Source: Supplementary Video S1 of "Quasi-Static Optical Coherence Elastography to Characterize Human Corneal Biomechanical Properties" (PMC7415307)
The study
The authors mount human donor corneal buttons on an artificial anterior chamber, change the pressure behind them in small steps, and use optical coherence tomography (OCT) to measure displacement and strain through the stroma, with or without Bowman's layer.

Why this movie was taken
It shows the plain structural OCT image of one intact cornea (Bowman's layer not ablated) through the whole pressure cycle: 10 to 30 mm Hg and back to 10, in 1 mm Hg steps. Epithelium, Descemet's membrane and endothelium had been removed; the paper attributes the irregular posterior surface to this removal. The view is a single vertical cross-section, anterior surface up. Grey level is OCT signal intensity; there is no stain. Axes are in mm (about 14 mm wide, 3.3 mm high). Each pressure was held 12 s before scanning. The text links the movie to the slower loading set (about 13 min per cornea). There are 40 frames, probably one per pressure step; no clock or pressure is printed.

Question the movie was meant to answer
How do the shape, position and internal layers of the cornea behave at different depths as pressure is raised and then lowered?

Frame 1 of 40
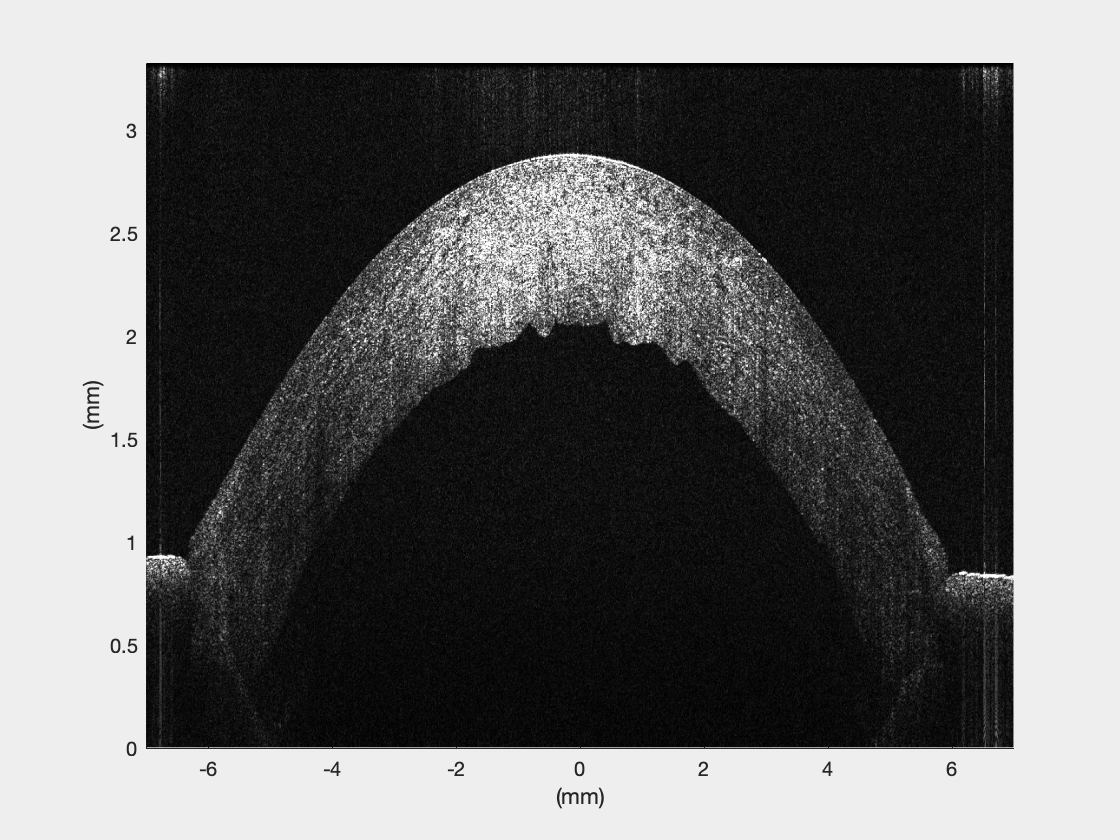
The cornea is a pressurised collagen shell, and here it is probably resting at or near the 10 mm Hg starting pressure. Its stroma is built of stacked collagen lamellae running mostly parallel to the surface. Pressure from behind stretches them in-plane, while the proteoglycan-rich, hydrated matrix between them resists or yields to compression through the thickness. Lamellae are known to interweave more in the anterior stroma, making it stiffer than the posterior stroma. Bowman's layer, a thin acellular collagen sheet, is intact here and should lie at the smooth, bright anterior edge, though it is not resolved as a separate band.

The dome is held at its rim by the artificial chamber, so added pressure can push the centre forward and squeeze the stroma; the cycle tests how far each depth moves and recovers. The real curvature is gentler than it looks, because height is stretched about threefold.

The central stroma spans roughly 0.8 mm on the plotted axis, against about 0.55 mm in a living cornea. If that scale is true tissue depth, the stroma is swollen, as expected without the endothelium's fluid pump. The notched posterior face fits stripping of Descemet's membrane. Stronger central signal partly reflects lamellae lying square to the beam, so it need not mean denser tissue.

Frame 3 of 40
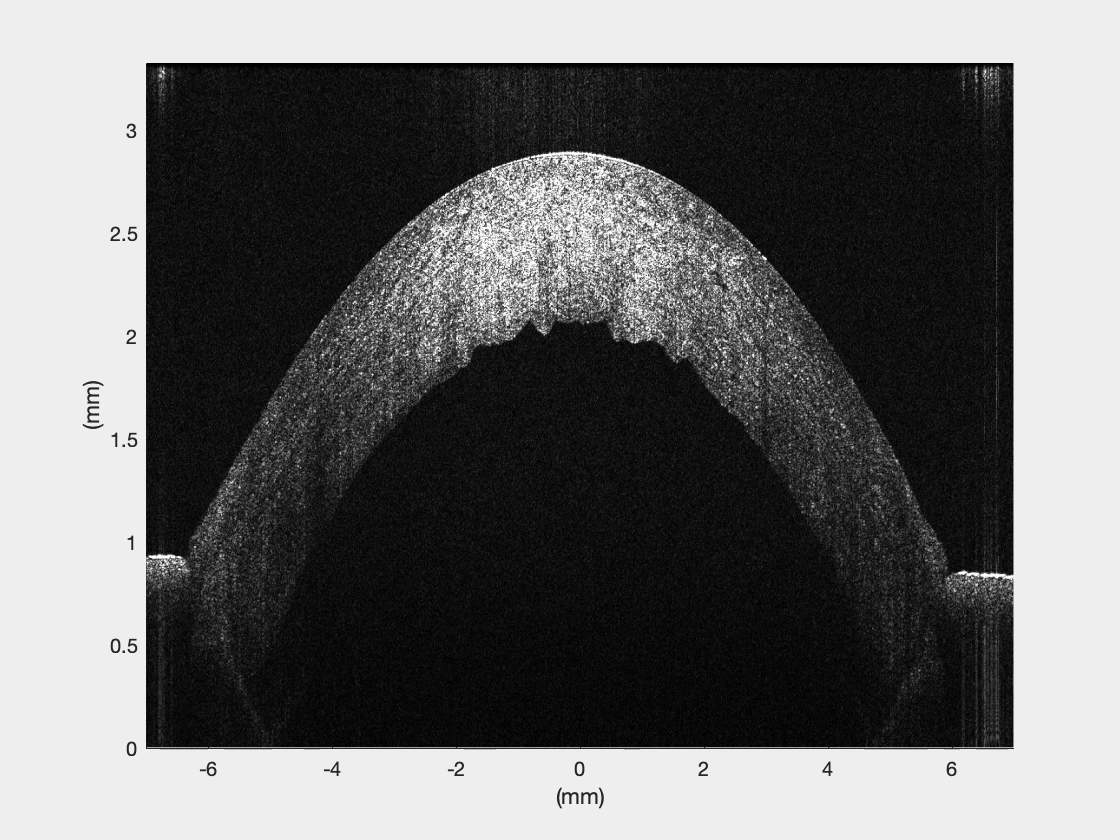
The cornea has begun to take up load, its centre bowing slightly forward as pressure behind it rises, probably by about 2 mm Hg over two steps. The anterior apex advances nearly 10 µm, with a rise at each step, while the clamped rim rises only about 2 µm. The dome is therefore mainly bulging rather than shifting with the mount.

The posterior face rises by the same 10 µm or so and its notches keep their shape, so whole-stroma thickness has not measurably changed. The speckle pattern at half depth, however, advances 2 to 3 µm more than either face. That hints that the anterior half is being squeezed while the posterior half opens slightly, but two steps are too few to establish it.

Such a small bulge fits collagen lamellae carrying tension around the shell. In other studies, crimped fibrils straighten and stiffen the tissue as load grows. Little water probably leaves the matrix during one short hold, but repeated holds could let it move.

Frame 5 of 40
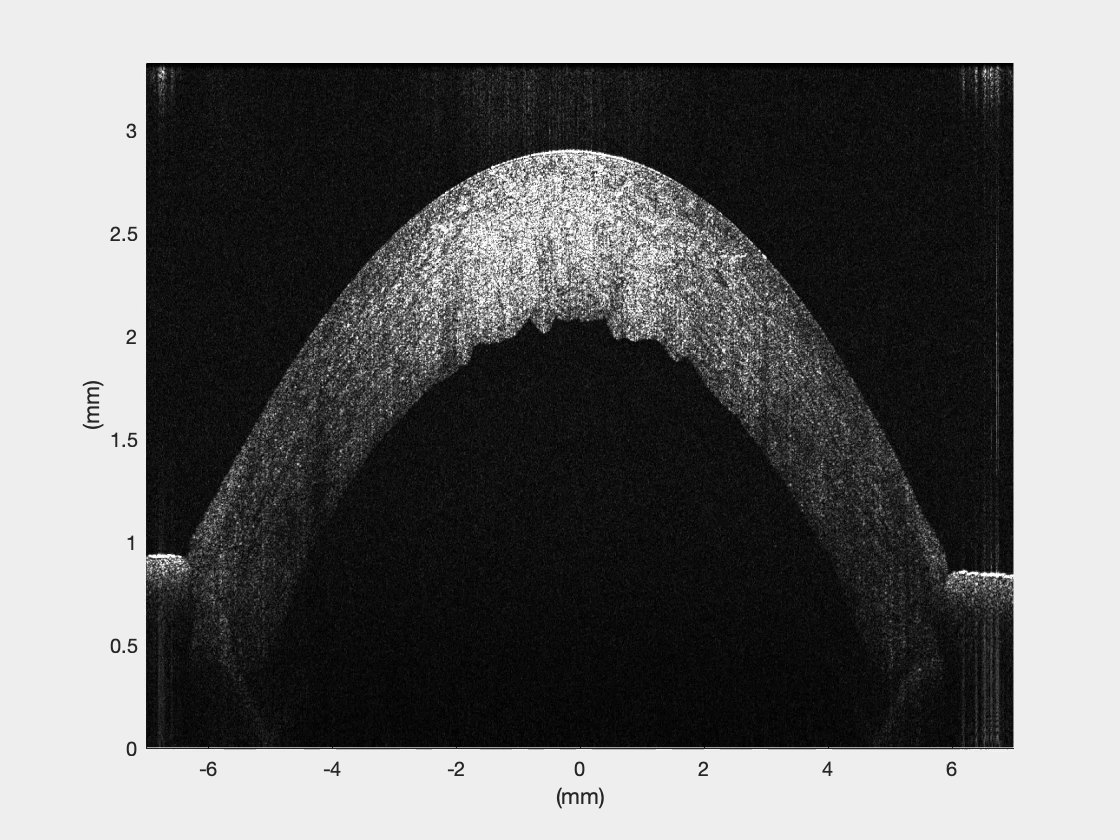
The cornea keeps yielding to the rising pressure, its apex moving forward roughly another 10 µm over two steps. About 3 µm of that is the clamped rim moving forward with it, so the dome bulges some 6 to 7 µm relative to its support. This is only slightly less than over the previous two steps, so no clear stiffening shows yet, and fibril straightening remains an inference from other work.

The stroma moves as one connected sheet but does not deform evenly through its depth. The posterior notches rise with the apex and gain about 2 µm on it, while mid-depth stroma has gained about 6 µm on the apex since the start. The anterior half is therefore probably being compressed and the posterior half is expanding slightly. A bright streak beside a small dark gap in the mid-stroma, to one side of the centre, persists and may mark a pocket of fluid between swollen lamellae.

Lamellae show no visible splitting or sliding, which fits proteoglycans and interweaving fibres binding them together. Pressure and time rise together here, so slow creep or water movement could contribute as much as load.

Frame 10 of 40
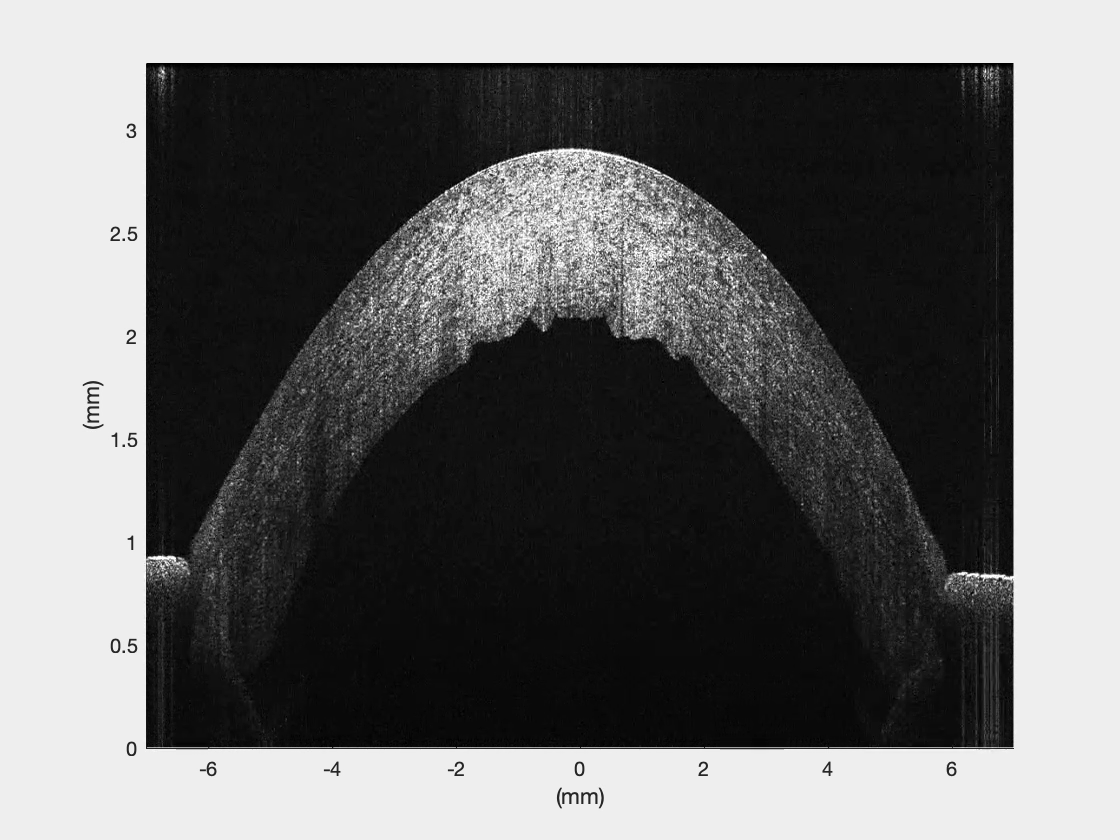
The cornea keeps carrying the rising load, now probably close to 19 mm Hg, and bulges somewhat less per step than before. The apex gains only about 5 µm over five steps, but the rim hardware settles backward by about 8 µm and hides much of the motion. Relative to the rim the dome advances about 2.5 µm per step, against 3.5 µm over the first four. This modest slowing is the direction expected if collagen lamellae take up slack and stiffen, although early settling of the tissue in its clamp could do the same.

The posterior notches keep their shape but rise about 9 µm, more than the apex, so the central stroma has now thinned by about 7 µm, just under 1%. The change is uneven in depth: the anterior half has lost about 15 µm while the posterior half has gained about 8 µm. In ex vivo pig corneas, raised pressure likewise compressed the anterior stroma and expanded the posterior, with swelling from the chamber side offered as one explanation (PMC7004960).

The mid-stromal streak and gap persist, and no lamellae split or slide visibly.

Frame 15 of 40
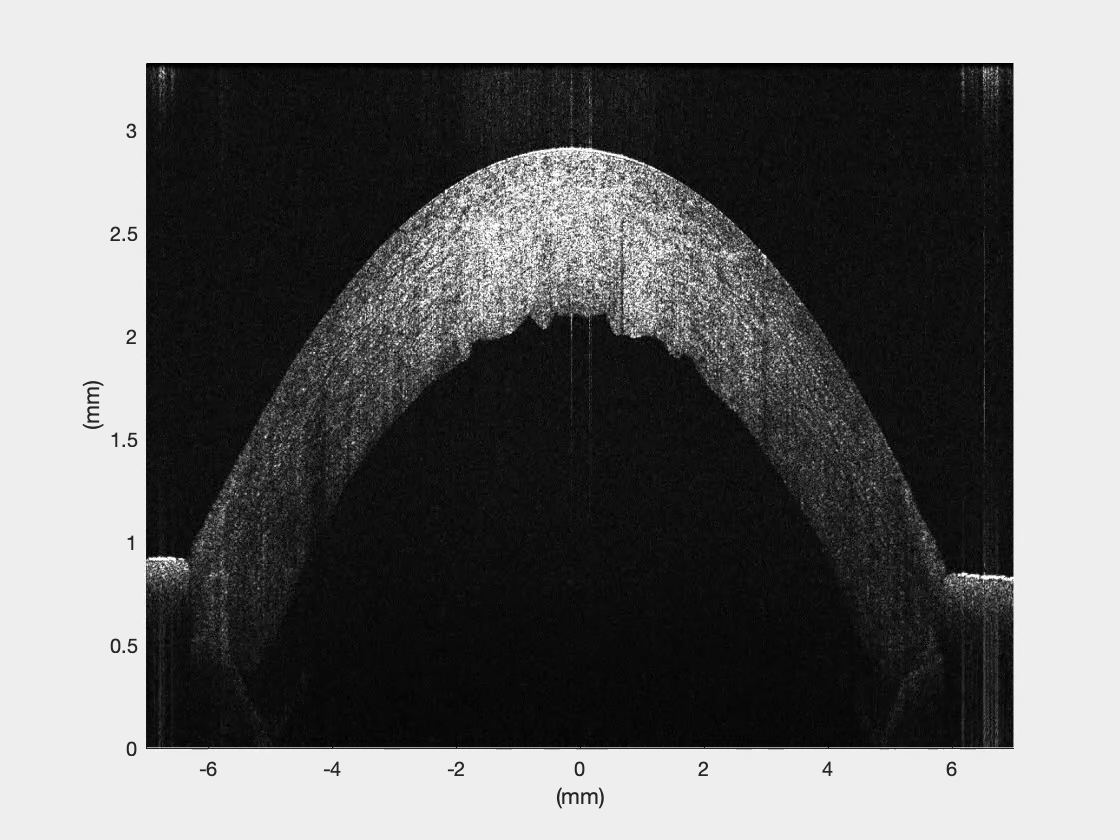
The cornea goes on bulging steadily while it takes on more load, with pressure now probably near 24 mm Hg. The anterior apex moves forward about 6 µm over these five steps and the rim settles backward about 5 µm, so the dome advances about 11 µm relative to its support. At 2.2 µm per step this is only slightly slower than over the previous five, which fits lamellae that are already fairly taut and stiffening little further.

The posterior notches keep their outline and rise about 12 µm, twice the apex, so the central stroma has now thinned by about 12 µm in all. The anterior half keeps losing thickness, about 25 µm since the start, while the posterior half has gained about 13 µm. Pressure would squeeze the matrix, but a posterior gain during loading is not simple compression. Water leaving the bare anterior stroma, or being drawn into the posterior stroma from the chamber, could contribute; nothing here reports water directly.

A narrow dark line beside the centre sharpens, but it runs along the beam and crosses the lamellae, so it is probably an optical shadow and not a tear.

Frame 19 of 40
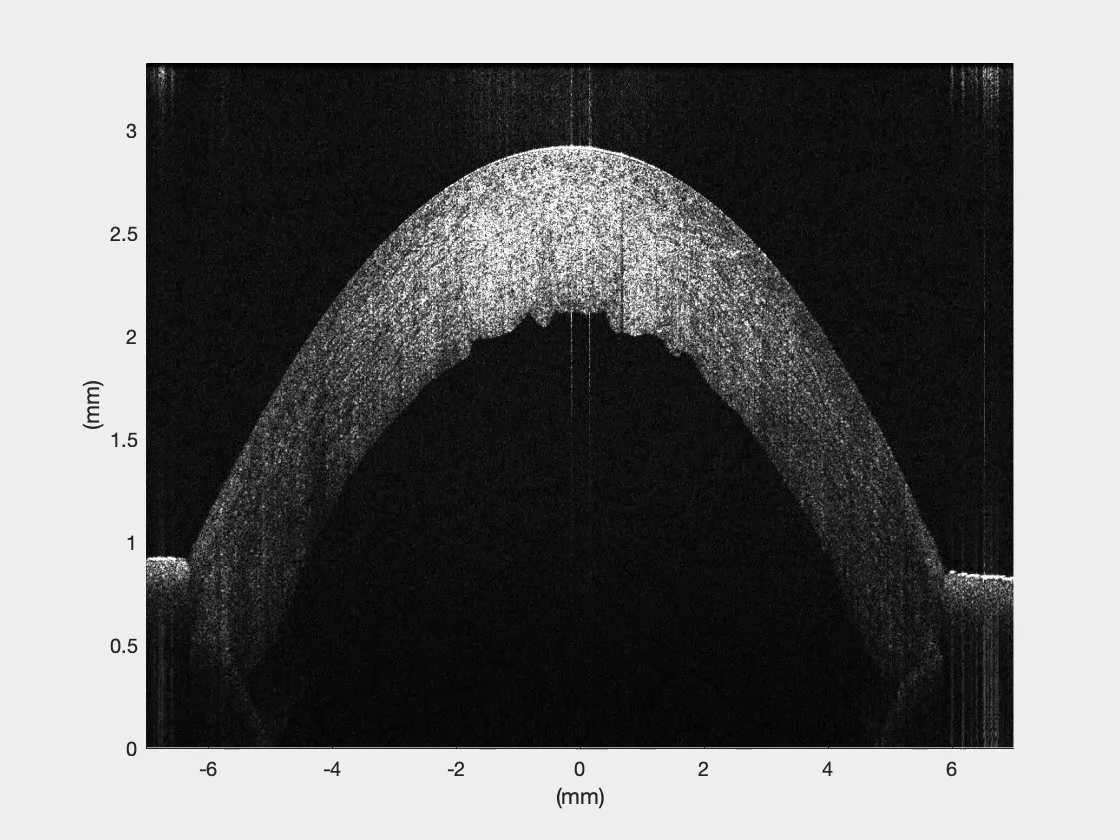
The cornea is close to its highest load, probably near 28 mm Hg, and is still bulging slowly. The anterior apex advances by about 8 to 9 µm over four steps while the rim moves less than 1 to 2 µm, so nearly all of this is the dome's own bulge. At about 2 µm per step it is close to the pace of the previous five steps and slower than the 3.5 µm per step at the start. The shell is therefore probably stiffer than at low load, as taut lamellae would make it, but is not stiffening sharply now.

The posterior notches keep their outline and rise about 11 µm, slightly more than the apex. The central stroma is now about 14 to 15 µm thinner than at the start, nearly 2%. The anterior half has lost about 30 µm and the posterior half has gained about 15 µm. Elastic squeezing, creep and water movement cannot be separated while pressure and time rise together.

The mid-stromal streak and its dark gap are still visible, fainter than at the start, so any fluid pocket there has not been obliterated by the load. The lamellae show no new separation.

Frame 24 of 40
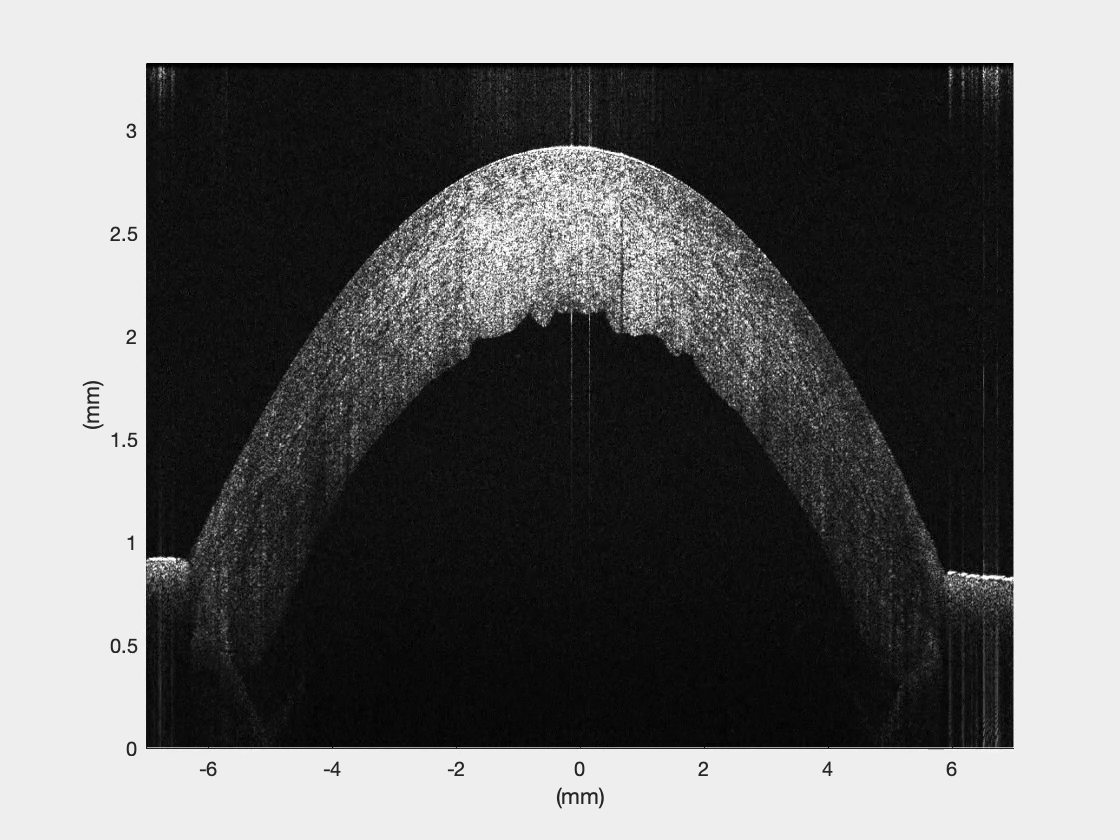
The cornea has passed its peak load and entered unloading, yet it has given back little of its bulge. The apex is furthest forward at frame 21, about 42 µm beyond its start, which fits 30 mm Hg there if each frame is one step. By frame 24 it has sunk about 4 µm, or 3 µm relative to the rim, so compared with frame 19 the faces look unmoved. At probably 27 mm Hg the apex sits 2 to 3 µm further forward than at the same pressure on the way up, a small difference in the direction of viscoelastic lag.

The mid-depth stroma does not follow the recoil and stays near its most forward position. The anterior half therefore keeps thinning, to about 36 µm lost, and the posterior half keeps thickening, to about 21 µm gained, although pressure is falling. A purely elastic response should have started to reverse. Slow creep or movement of water through the depth now looks more likely to drive this part of the change.

The mid-stromal streak and its dark gap persist through the turnaround, fainter than at the start. No pocket visibly closes, and the stroma around it shows no collapse or tear.

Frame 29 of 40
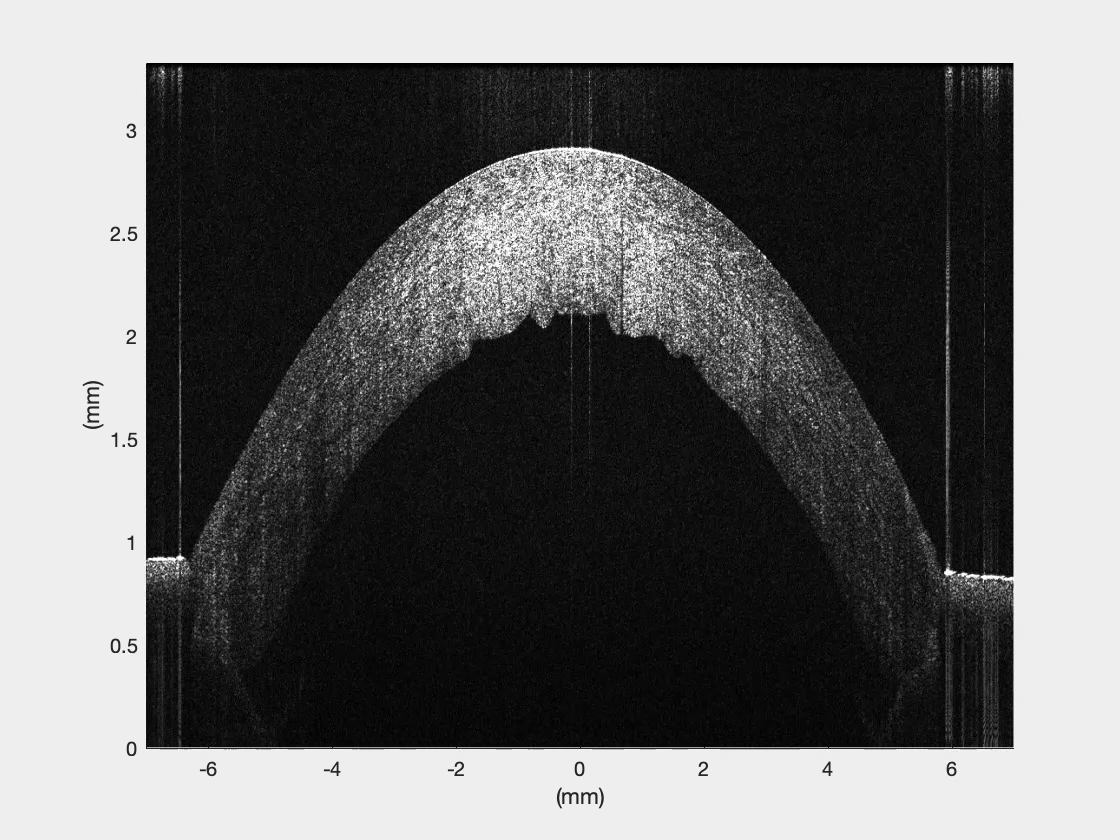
The cornea is now giving back a little of its bulge as pressure falls, probably to about 22 mm Hg. The anterior apex settles by about 7 µm over five steps while the rim barely moves, so the retreat is the stroma's own recoil. At about 1.5 µm per step it is slower than the 2 µm per step seen near this load on the way up, as expected if viscoelastic lag or creep holds the dome forward.

The posterior notches keep their outline and drop by about 6 to 7 µm, so whole-stroma thickness shows no rebound and stays about 16 µm below its start. This steady total hides continuing change inside: mid-depth stroma sinks only about 2 µm, so the anterior half thins by a further 5 µm and the posterior half thickens by about 4 µm. Because the trend did not reverse with pressure, it probably follows time more than load. Water drawn into the posterior stroma, with the anterior stroma compressed or drying, would fit, but is a guess.

The streak and a faint dark gap remain in the mid-stroma, so unloading has not visibly changed any fluid pocket. The lamellae show no new separation.

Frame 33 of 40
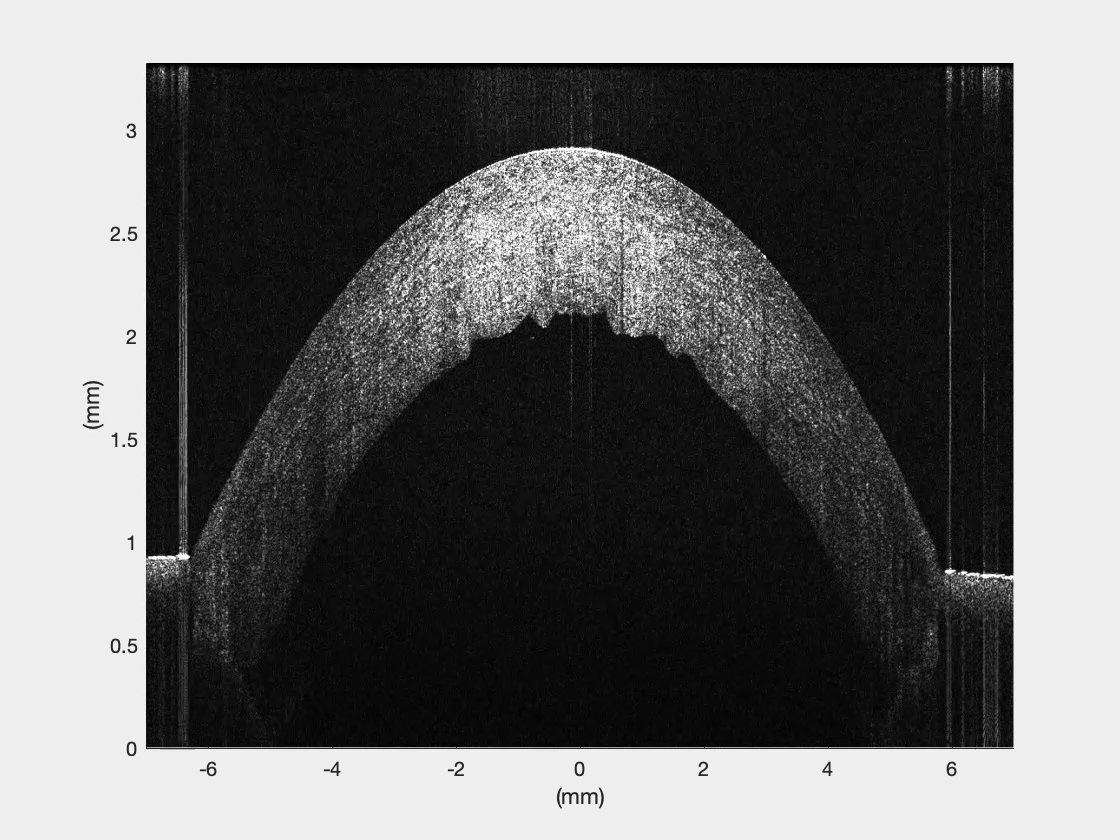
The cornea keeps recoiling as the load falls, probably to about 18 mm Hg, but the mount hides it. The anterior apex does not shift over these four steps, while the rim hardware moves forward by about 7 µm. Relative to the rim the dome has therefore sunk about 7 µm, or 1.7 µm per step, slightly faster than before.

Relative to the rim, the apex is about 7 µm further forward than at this pressure during loading, around frame 9, and the central posterior face about 18 µm further forward. The shell has therefore not retraced its loading path. Viscoelastic lag fits the apex, and donor eyes inflated and deflated in other work also showed hysteresis with residual thinning (PMC4232387).

The posterior notches keep their shape, and the stroma has not re-thickened. Its anterior half has thinned by another 4 to 5 µm and its posterior half has thickened by about 4 µm, so redistribution through the depth continues during unloading. The mid-stromal gap has faded into the speckle, which could be slow closure, loss of contrast or drift out of the scan plane. No lamellae separate.

